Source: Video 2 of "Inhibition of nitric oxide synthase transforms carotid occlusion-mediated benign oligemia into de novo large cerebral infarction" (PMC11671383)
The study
The authors tie off one common carotid artery in mice, with or without the nitric oxide synthase inhibitor L-NAME (400 mg/kg, intraperitoneal), and follow brain blood flow and tissue outcome.

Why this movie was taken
It is part of the laser speckle contrast imaging of the cortex, recorded at baseline and for 6 h after L-NAME plus right carotid occlusion under isoflurane. By file order and caption it should show one BALB/c mouse (Figure 2B); the frames carry no label confirming this. Single panel, top view of the brain. There is no dye or fluorescent marker: colour is a false-colour map of blood-flow signal (flux). No colour bar is shown; red presumably means higher flow and blue lower. The image side corresponding to the occluded artery is not labelled. The printed clock runs from 0 to 64 s, about 1 s per frame; 0 s is the start of the clip, and its time after occlusion is not given. No scale bar.

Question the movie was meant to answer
Does blood flow change over this period, where and when, and do the two hemispheres behave alike?

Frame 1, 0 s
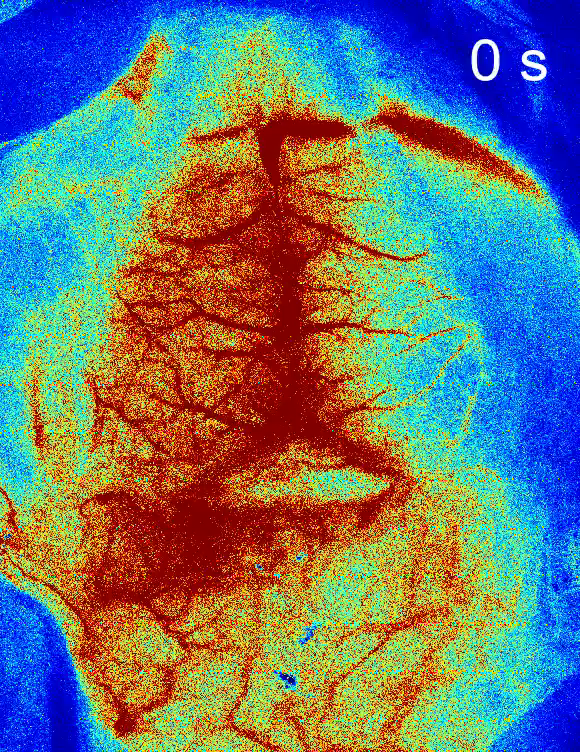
The mouse cortex is fed largely by the carotid arteries through the circle of Willis, with the anterior cerebral artery supplying the strip beside the midline and the middle cerebral artery the lateral cortex. When one carotid is tied, that side depends on communicating arteries at the brain base and on pial collaterals linking these territories. BALB/c mice are known to have few pial collaterals. Nitric oxide normally relaxes arteriolar smooth muscle and helps collaterals dilate, so L-NAME tests whether flow can be maintained without that reserve.

Moving blood cells blur the laser speckle, giving a relative flux map of the surface. The superior sagittal sinus saturates the scale along the midline, joined by cortical veins and continuing into the transverse sinuses behind.

The hemispheres are already unequal. One has high flux across its exposed cortex; in the other, flux is moderate beside the sinus and falls steeply laterally, where the fine vessels fade. This medial-to-lateral gradient fits middle cerebral territory being hit hardest, with the midline strip probably helped by cross-flow from the opposite side. The weaker hemisphere is presumably the occluded one, though without a baseline, skull curvature or uneven illumination could contribute. Whether this deficit is stable cannot be told yet.

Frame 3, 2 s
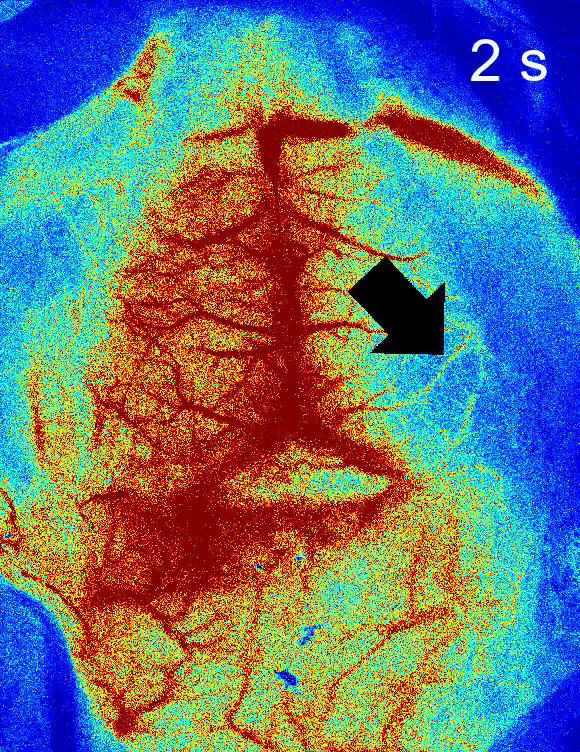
The weaker hemisphere is losing flow across most of its cortex, not only in the patch the authors now mark with an arrow. Over these 2 s the lateral middle cerebral cortex loses about 14% of its displayed flux, the cortex nearer the midline about 5–10%, and the frontal cortex about 6%. The fall is deepest laterally, where perfusion pressure should be lowest and there is least reserve; near the sinus the saturated scale can hide an early loss.

A drop that starts together over a wide area suggests less blood entering the whole supply, through a fall in perfusion pressure or in collateral inflow. The opposite parasagittal cortex also slips by 2–3%, which would fit a shared cause. A spreading depolarization is another possibility: in other brains, neurons and glia depolarize en masse and nearby arterioles can constrict, more readily when nitric oxide is scarce (PMC9259535). A low-flow front advancing across the cortex would favour that, but 2 s is too short to tell, or to exclude ordinary fluctuation.

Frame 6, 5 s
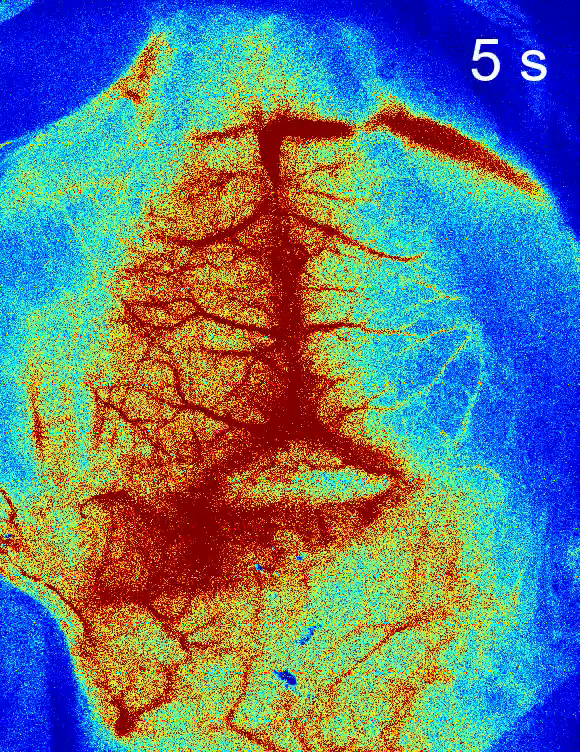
The weaker hemisphere keeps losing flow, still as one territory. By 5 s its lateral cortex is down to about 77% of its starting flux and the medial cortex to about 83–88%, so the low-flux zone deepens and looks broader although the arrow hid its medial side until now. The opposite parasagittal cortex also drifts down, to about 93%, while its lateral cortex barely changes. The decline is therefore graded by territory: greatest where collateral supply is poorest, small where supply is good.

The distal pial branches remain traceable but lose the same share of their flux as the tissue between them, about a fifth. That points to less blood arriving through the supplying arteries rather than a loss confined to the microcirculation, where constricting penetrating arterioles or swollen tissue might dim first.

A spreading depolarization remains possible. Such waves travel only a few millimetres per minute, about 3.7 mm/min in one rat series (PMC9903222), so no clear front would be expected within 3 s.

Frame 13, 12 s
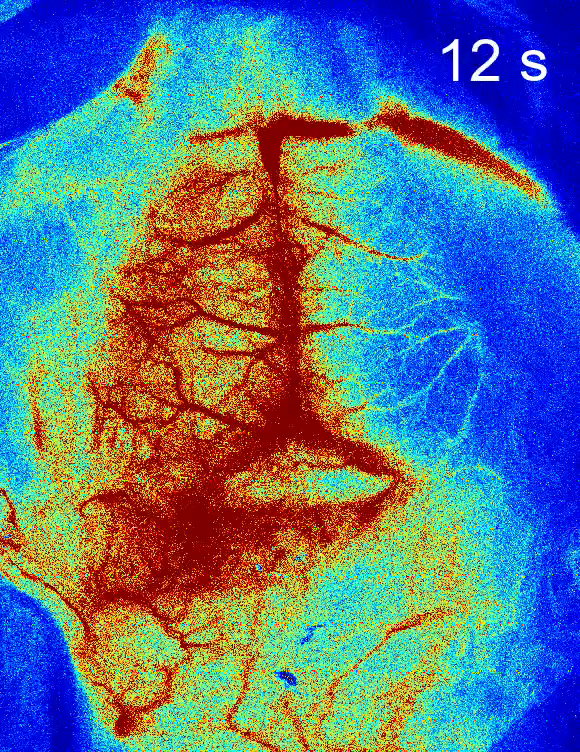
The weaker hemisphere loses flow steadily and in unison over these 7 s. Lateral and mid cortex each lose about a quarter of the flux they had at 5 s, and the medial and frontal cortex lose about a sixth. The low-flux zone therefore appears to extend forward and toward the midline, but mainly because cortex that began higher is sinking at the same time. The distal pial branches fade in step with the tissue around them, as do the outer parts of the vessels running to the sinus, as expected if less blood enters and less drains.

The opposite parasagittal cortex declines too, to about 87% of its starting flux, while its lateral cortex holds. In mice both medial cortices are supplied by a common anterior cerebral artery (PMC10815552), so a fall in shared inflow, or blood drawn through it toward the starved side, could weaken both. Tissue behind the transverse sinus on the weak side also dims.

This broad, graded decline fits falling perfusion pressure or collateral inflow better than a wave leaving a lateral focus. Flux alone shows neither depolarization nor arteriolar constriction.

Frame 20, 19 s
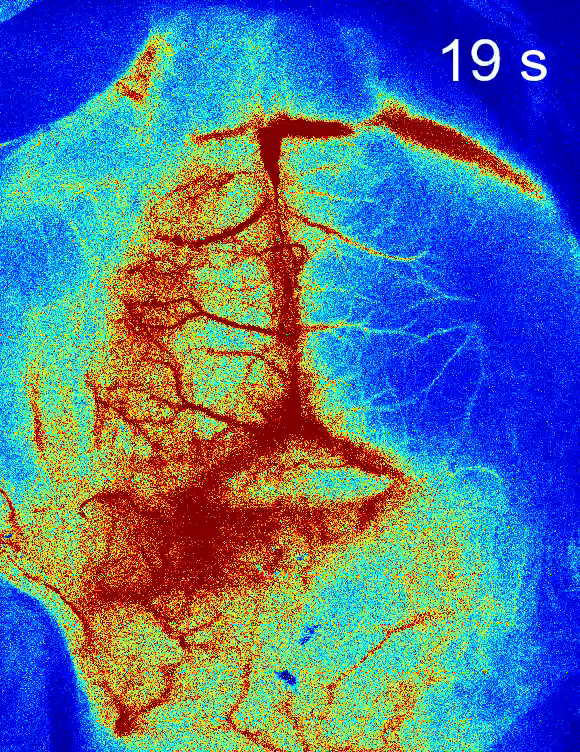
The ischaemic side is now losing flow across its whole middle cerebral territory and the midline strip together. By 19 s the lateral cortex is at about 37% of its starting flux, the medial cortex at about half and the frontal cortex at about 55%. The perfused strip narrows and the vessels entering the sinus keep high flux over a shorter length, probably because less blood reaches the tissue they drain.

The decline has no travelling order: from the medial cortex to the outermost lateral cortex, tissue passes the midpoint of its fall at nearly the same moment, about 12–13 s. The advancing low-flux contour is thus mostly the existing gradient sinking. That weakens a spreading depolarization as the direct cause of this fall.

The opposite parasagittal cortex now falls clearly, from about 87% to 68% of its starting flux, with its steepest loss after 16 s, while its lateral middle cerebral cortex holds. Together the affected areas are the weak middle cerebral territory and the anterior cerebral territories on both sides. A drop in shared inflow or perfusion pressure could produce this, sparing only the cortex with its own open carotid; constriction in the common supply would look similar.

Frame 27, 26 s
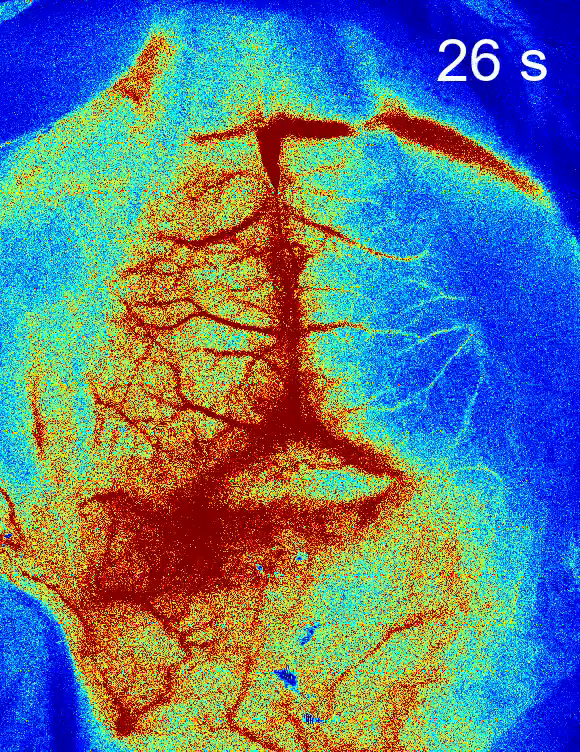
The weaker hemisphere is now regaining flow, so the deficit was partly reversible. Flow is lowest at 20 s; a brief brightening at 21 s also includes scalp and tissue outside the brain, so it is probably movement. From 22 s the recovery is gradual. The strip beside the sinus widens, the vessels joining the sinus regain high flux farther out, and the distal pial branches reappear. The lateral middle cerebral core stays lowest, but from its trough it recovers in proportion as much as the medial cortex, from about a third to just over half of its starting flux.

The opposite parasagittal cortex recovers alongside it, from about 65% to 80% of its starting flux, while the opposite lateral cortex slips slightly. Both medial cortices and the weak middle cerebral territory thus rise together as they fell together, which suggests that their shared inflow or perfusion pressure improved. Relaxing arterioles in the anterior cerebral supply could also do this.

Recovery within a few seconds over the whole area is easier to explain as passive flow following its supply than as tissue emerging from a depolarization wave, though another fall could follow.

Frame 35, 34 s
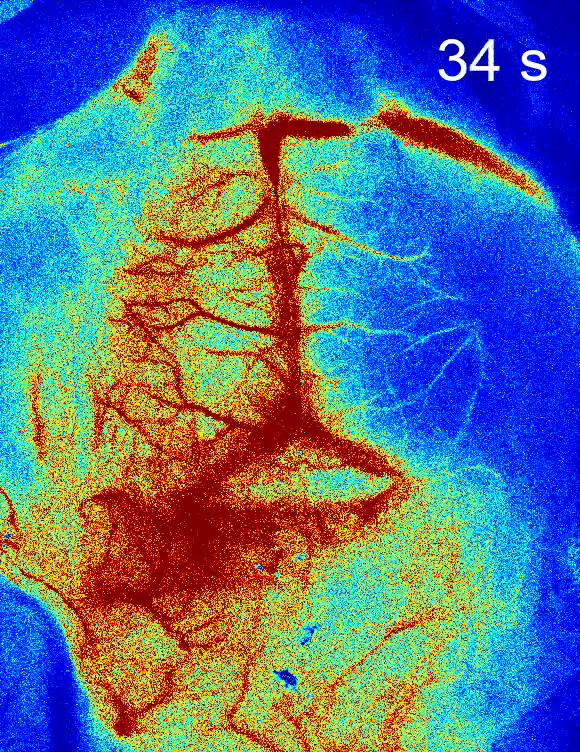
The weaker hemisphere loses flow again, so the recovery was temporary. Perfusion peaks at 30 s, when both medial cortices strengthen, then declines every second to 34 s. The lateral middle cerebral cortex falls from about 62% back to 40% of its starting flux, close to its level at 19 s; its distal pial branches fade and the perfused midline strip narrows.

The opposite parasagittal cortex turns at the same second and falls from about 86% to 71%, again while its lateral cortex is little changed. A small fall in arterial pressure, cardiac output or common anterior cerebral inflow could do this, hitting the weak side harder because vessels near maximal dilation, fed through few collaterals, cannot compensate.

A second fall that again involves both medial cortices argues further against a single depolarization wave. Slow vasomotion is an alternative: in rats, L-NAME makes cortical flow oscillate (PMC3013104). Those oscillations have a period near 7 s, though, whereas these falls are longer; two dips do not establish a rhythm, and no pressure trace is shown.

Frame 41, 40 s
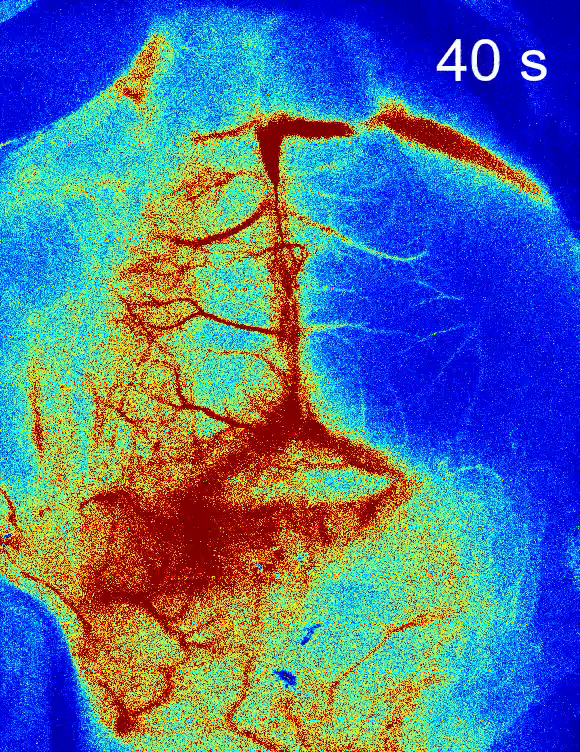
The weaker hemisphere sinks further into ischaemia, and flow now fails well into the midline strip. It drops steadily from 34 to 36 s, pauses at 37 s, then declines more slowly to 40 s. The lateral cortex reaches about a quarter of its starting flux and the medial cortex about a third. The lateral pial branches almost disappear, and only a narrow, dimmed band survives beside the sinus. The vessels joining the sinus lose signal even near their trunks, so anterior cerebral inflow and venous return are probably both falling.

The opposite parasagittal cortex loses about another quarter of its flux, against about a third on the weak side, and settles near half of its starting level. Its islands of tissue between vessels become plainly underperfused, while its lateral cortex is only slightly lower. This is therefore a bilateral anterior cerebral deficit plus a one-sided middle cerebral deficit.

Spreading ischaemia with constriction, favoured by lost nitric oxide, remains possible, but it should advance across the cortex. Here the whole weak hemisphere reached the middle of this second fall within a second or two, near 34–35 s, with the opposite strip barely behind. A drop in shared perfusion pressure or inflow explains that more simply.

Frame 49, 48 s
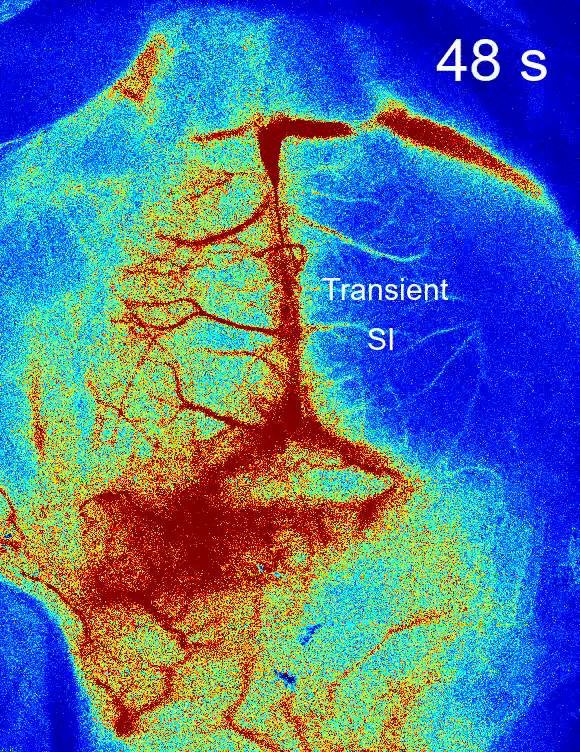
The ischaemic hemisphere reaches its lowest flow and then begins to reperfuse. At 43–44 s the lateral cortex holds only about 22% of its starting flux and the medial cortex about 30%, with the distal pial branches nearly lost. Flow creeps up from 45 s and more clearly at 48 s, when the diagonal lateral branches are traceable again and the midline strip widens, most clearly toward the back; the frontal cortex lags. The lateral core remains severely underperfused.

The opposite parasagittal cortex also bottoms out, at about half of its starting flux at 43–46 s, and turns upward with the weak side by 47–48 s. The brief brightening at 41 s is strongest behind the transverse sinus and also touches the background, so it is probably a breath or movement. The shared trough keeps common inflow or perfusion pressure as the leading explanation.

The authors now label this "Transient SI", presumably spreading ischaemia, in which low nitric oxide and raised extracellular potassium turn the vascular response to depolarization into constriction (PMC9259535). The depth fits that name, but the fall was nearly synchronous rather than visibly spreading, and flux alone cannot confirm depolarization.

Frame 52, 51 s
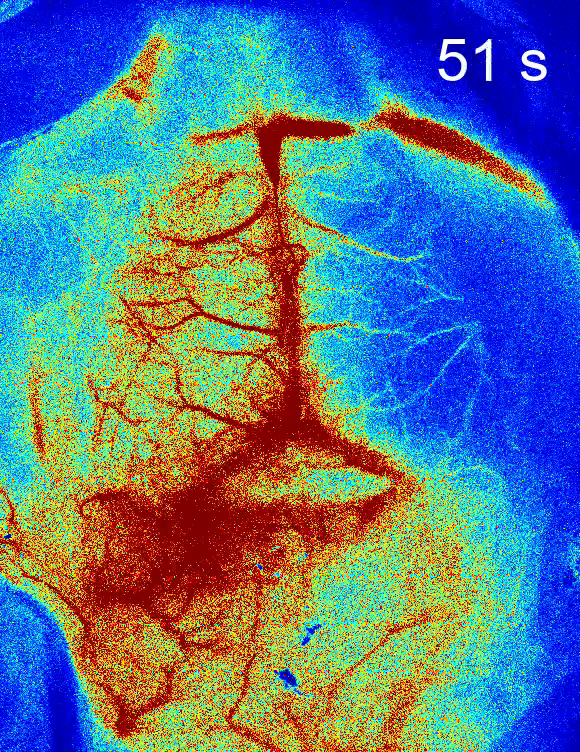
The ischaemic hemisphere keeps reperfusing, and its territories rise together. From 48 to 50 s the gain is small; at 51 s it is clear, as the strip beside the sinus widens, the anterior and mid-cortical vessels regain flux farther from the sinus, and fine pial branches become traceable, some of them previously under the authors' label. The lateral middle cerebral core still carries the least flow, but it gains at least as much in proportion as the medial cortex, from about 31% to 45% of its starting flux. The return looks midline-first because that tissue started higher.

The opposite parasagittal cortex also rises, from about 59% to 70% of its starting flux, mostly at 51 s, when the sinus and the tissue behind the transverse sinus strengthen too. Rising arterial pressure, cardiac output or common anterior cerebral inflow would lift both sides in this way; relaxing arterioles may add to it.

Because neither the fall nor the return shows a travelling order, this recovery does not look like a wave of constriction releasing tissue behind it. Distance from collateral supply seems to set how deep each area falls, rather than when it recovers.

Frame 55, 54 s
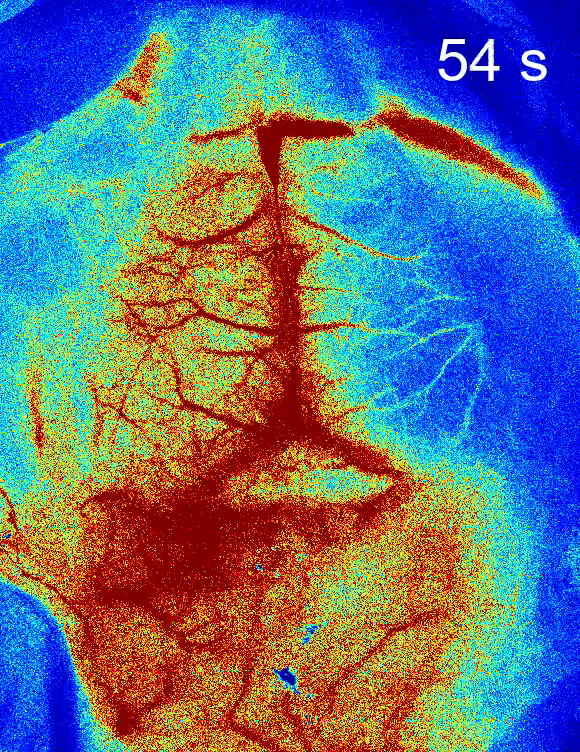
The ischaemic hemisphere keeps reperfusing, and flow now reaches its more distal pial network. The gain continues through 52, 53 and 54 s: the midline strip widens, the mid-cortical vessel carries high flux farther from the sinus, and the diagonal and posterior lateral branches become continuous. The lateral cortex rises from about 45% to 58% of its starting flux and the medial cortex from 56% to 70%, so the outermost middle cerebral cortex stays lowest. Vessels and the tissue between them recover in the same proportion, as expected if pressure is returning upstream.

The opposite parasagittal cortex climbs just as steadily, from about 70% to 81%, so a shared rise in arterial pressure, cardiac output or common inflow probably leads. The sharp surge behind the sinus at 52 s largely subsides by 53 s and has no equal in either cortex; a breath could cause it, since movement also blurs speckle. The steadier gain in both hemispheres is therefore better evidence of reperfusion, though it does not show what triggered the earlier fall.

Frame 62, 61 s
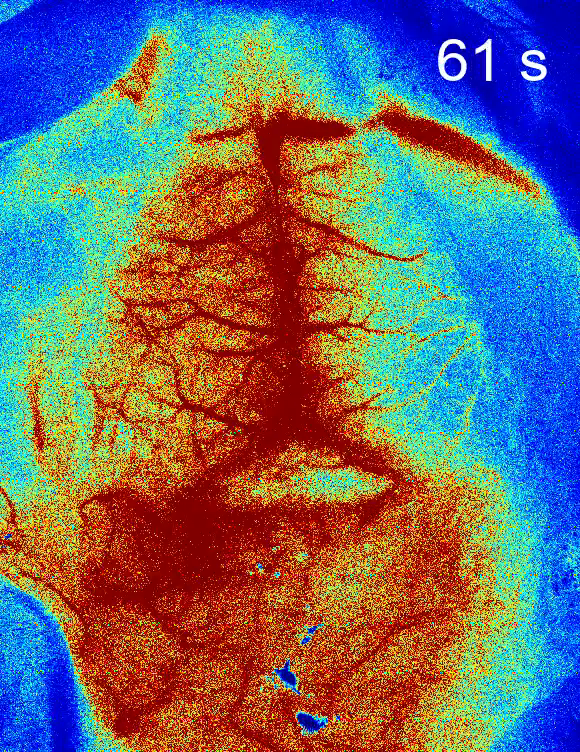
The ischaemic hemisphere regains most of its remaining deficit in one late step. From 54 to 60 s it gains slowly, the lateral cortex from about 58% to 65% of its starting flux and the medial cortex from 70% to 78%, while the opposite parasagittal cortex edges from 81% to 85% and only the tissue behind the transverse sinus surges and falls from second to second. At 61 s flux jumps across both hemispheres: anterior and mid-cortical vessels and lateral branches carry far more signal, and the tissue between them brightens. Cortex on both sides reaches about 93–99% of its starting flux; the outermost lateral cortex is still the lowest, but by about as much as at the start.

So abrupt and bilateral a step is probably not arteriolar relaxation alone. Scalp and background also brighten slightly, so a breath or movement blurring the speckle contributes, and a rise in arterial pressure or cardiac output could do the rest. Yet a comparable surge behind the sinus at 58 s brought the cortex much less, so this is more than that recurrent flicker. Whether it persists will separate reperfusion from a momentary surge.

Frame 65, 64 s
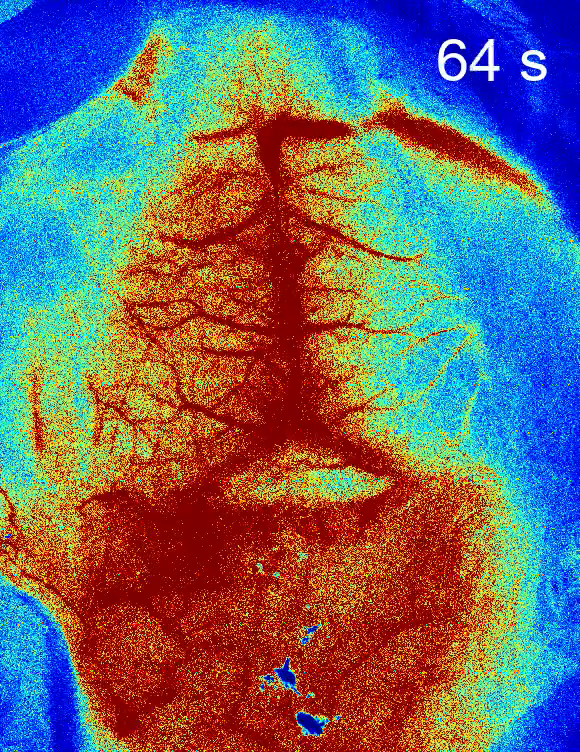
The ischaemic hemisphere keeps the flow it regained, so the jump at 61 s was not just a momentary surge. From 61 to 64 s its lateral and medial cortex hold at about 95–99% of their starting flux, the midline strip stays wide and the distal pial branches remain continuous. The opposite parasagittal cortex also holds, at about 98–99%, while the tissue behind the transverse sinus peaks near 63 s and then partly subsides. A breath or movement may have inflated the step, but the sustained level on both sides points to restored pressure or inflow.

The outermost middle cerebral cortex remains low only as it was at 0 s, so the loss during this clip has reversed but the standing deficit has not. Over the clip, the weak side suffers a brief dip and then a deeper, reversible loss, and the opposite parasagittal cortex follows the same course at smaller amplitude while the opposite lateral cortex changes little. The authors call this transient spreading ischaemia. The near-synchronous, two-sided course fits a passive fall in shared perfusion at least as well, and flux alone cannot show depolarization or isolate the role of nitric oxide.

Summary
In this mouse, one carotid is tied, so cortex on that side presumably depends on cross-flow and the few pial collaterals typical of BALB/c mice, while L-NAME removes nitric oxide's relaxation of arterioles. Speckle flux reports relative surface flow. At 0 s one hemisphere is already weaker, with flow falling laterally. From the first seconds the whole hemisphere loses flow together, deepest laterally, to about a third of its starting flux there at 20 s. Partial recovery peaks at 30 s. A deeper fall follows, lowest at 43–44 s (about 22% laterally, 30% medially), when distal pial vessels almost disappear. Flow returns from 45 s, jumps in both hemispheres at 61 s and holds near its 0 s level to 64 s, so the remaining lateral deficit was present at the start. The opposite parasagittal cortex follows the same course, down to about half of its starting flux, while the opposite lateral cortex changes little. A fall in inflow or perfusion pressure shared by both anterior cerebral territories and the poorly collateralised middle cerebral territory fits best; constriction in that supply is possible.

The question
Flow clearly changes, and the hemispheres share its timing but not its depth. The weaker side dips by 20 s, rebounds to 30 s, fails more deeply by 43–44 s and regains roughly its starting level by 61–64 s. The loss is deepest laterally and leaves a narrow midline strip, but it does not visibly spread: most of the weak hemisphere passes the middle of each fall within about 2–3 s, so the moving low-flux edge mainly shows a standing gradient sinking. The opposite parasagittal cortex falls by about half and recovers too. The movie answers clearly for this minute, but only partly for the full period, because it shows neither baseline nor the 6 h course. The weaker side is presumably the occluded one. One mouse without controls, pressure or electrical recording cannot establish depolarization or L-NAME's contribution.

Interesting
First, the opposite parasagittal cortex tracks the ischaemic side almost second by second. Both medial cortices share an anterior cerebral supply in mice, and L-NAME with carotid occlusion lowers flow in the opposite hemisphere too (PMC10815552). I am fairly sure of the coupling, unsure whether it reflects pressure, shared constriction or blood drawn across; recording arterial pressure and flow in both carotid territories would help.

Second, this fall is nearly synchronous, whereas in the authors' clip of persistent spreading ischaemia a dark front visibly expands from a lateral focus, taking some 15 s to cross most of the territory. In rats, depolarization-linked ischaemia propagates, while a passive fall following blood pressure is uniform over the field (PMC9259535). This event may be closer to the second kind. The lack of spread is clear, the cause a guess. Direct-current and potassium electrodes with pressure recording, with and without a nitric oxide donor, could test it.

Third, tissue behind the transverse sinus finishes about a third above its 0 s flux while the cortex merely returns to its starting level. Blood could be shifting toward vertebrobasilar supply, but this tissue flickers every few seconds and breathing movement also raises flux. Confidence is low; record respiration and motion, and measure basilar flow.

